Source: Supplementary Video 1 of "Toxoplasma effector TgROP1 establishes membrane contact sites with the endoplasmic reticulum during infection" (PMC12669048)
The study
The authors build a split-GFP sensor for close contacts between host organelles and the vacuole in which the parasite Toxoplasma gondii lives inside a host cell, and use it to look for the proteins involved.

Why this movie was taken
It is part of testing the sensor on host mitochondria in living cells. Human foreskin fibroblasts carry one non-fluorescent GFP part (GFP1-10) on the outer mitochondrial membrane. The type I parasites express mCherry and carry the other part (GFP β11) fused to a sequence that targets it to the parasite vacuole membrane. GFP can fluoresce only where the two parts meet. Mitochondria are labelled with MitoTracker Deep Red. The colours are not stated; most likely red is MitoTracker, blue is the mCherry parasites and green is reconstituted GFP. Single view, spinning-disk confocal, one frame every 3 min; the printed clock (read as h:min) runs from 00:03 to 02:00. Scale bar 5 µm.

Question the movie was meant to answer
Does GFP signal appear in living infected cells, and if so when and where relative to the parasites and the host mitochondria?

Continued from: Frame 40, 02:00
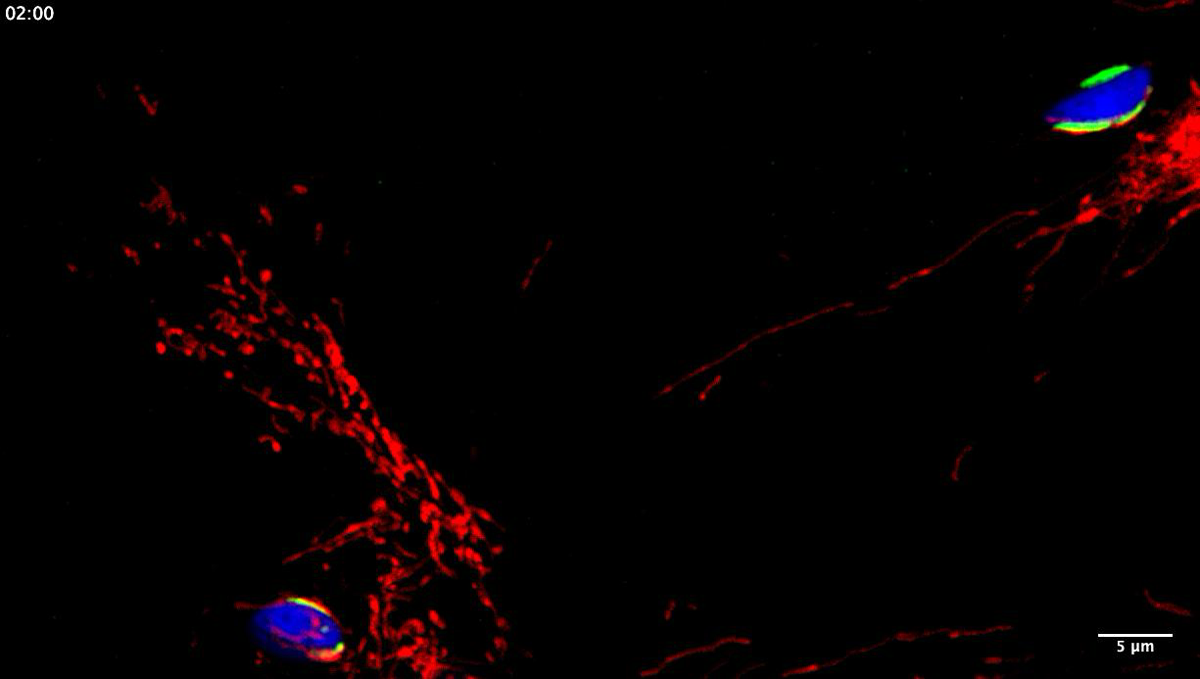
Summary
*Toxoplasma* holds host mitochondria against its vacuole, and the sensor lights where β11 on the vacuole membrane meets GFP1-10 on the mitochondrial surface. At 00:03 the first parasite lies beside a fibroblast's perinuclear mitochondria with no GFP. A mitochondrial tubule touches it by 00:09, and some mitochondrial material stays on its surface thereafter, shifting along the flank as parasite and host network travel together. A second foothold appears by 00:42, and mitochondria line much of the near end by 00:57. A faint GFP point flickers on its flank strip from 00:48 and exceeds noise at 00:57; GFP lines cover about 2 µm on each flank by 01:12. They brighten along mitochondria mostly already in place, forming two bands of about 4 and 7 µm by 02:00. The second parasite is already GFP-positive when it comes into view (00:54), and the third likewise (01:15). The second parasite's signal comes and goes, probably with focus or rotation. This sequence fits contact first, then β11 delivery, pairing and chromophore maturation. MAF1, binding TOM70, is the likely tether from other work (PMC10732070), but this movie does not test it.

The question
Yes: GFP appears in living infected cells, and the movie shows this clearly. None rises above noise before 00:48; it is distinct on the second parasite at 00:54, on both flanks of the first by 01:12, and bright on both at 02:00. It lies at or over parasites alongside MitoTracker-labelled mitochondria, while equally bright mitochondria away from parasites stay GFP-free. On the first parasite it sits slightly to the parasite side of MitoTracker on both flanks until about 01:39, which a sideways channel shift would not produce.

Timing is answered only partly. At the first parasite, faint points follow first apparent contact by 40–50 min and continuous signal by about an hour. Invasion was not seen, the other two parasites' onsets lie out of view, and maturation delays the signal. Without a vacuole marker or a β11-free control here, the exact membrane and sensor specificity are inferred. The channel colours are also inferred.

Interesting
1. Mitochondria seemed to slide or exchange by micrometres on the first parasite before clear GFP, but the outer strip then kept its place to within about half a micrometre until 01:42. Near-irreversible split GFP may lock contacts. Low to moderate confidence: tethering could mature anyway, and this strip shifted about 1 µm and lengthened at 01:45–01:48. Test: measure contact dwell times for parasites without β11, or with a reversible sensor.

2. MitoTracker in the first parasite's outer strip drops by about two-thirds between 01:42 and 01:45 and is almost gone at 02:00, while GFP lengthens and strengthens. The separate channels rule out bright GFP simply masking it. The held mitochondrion may depolarise, or outer membrane may remain without matrix, like the outer-membrane structures mitochondria shed at this vacuole in other work (PMC10732070). Moderate confidence in the loss, low in its cause, since focus may contribute. Test: z-stacks, TMRM, and independent matrix and outer-membrane markers, with and without MAF1.

3. Mitochondria around the second parasite are already short rods and beads by 00:51, when it first comes into view, and stay so to 02:00, while the first parasite's host keeps long tubules. Infection, stress or light damage could drive fission in that cell. Moderate confidence in the shape difference, low in its cause. Test: uninfected cells under equal illumination, with and without DRP1.

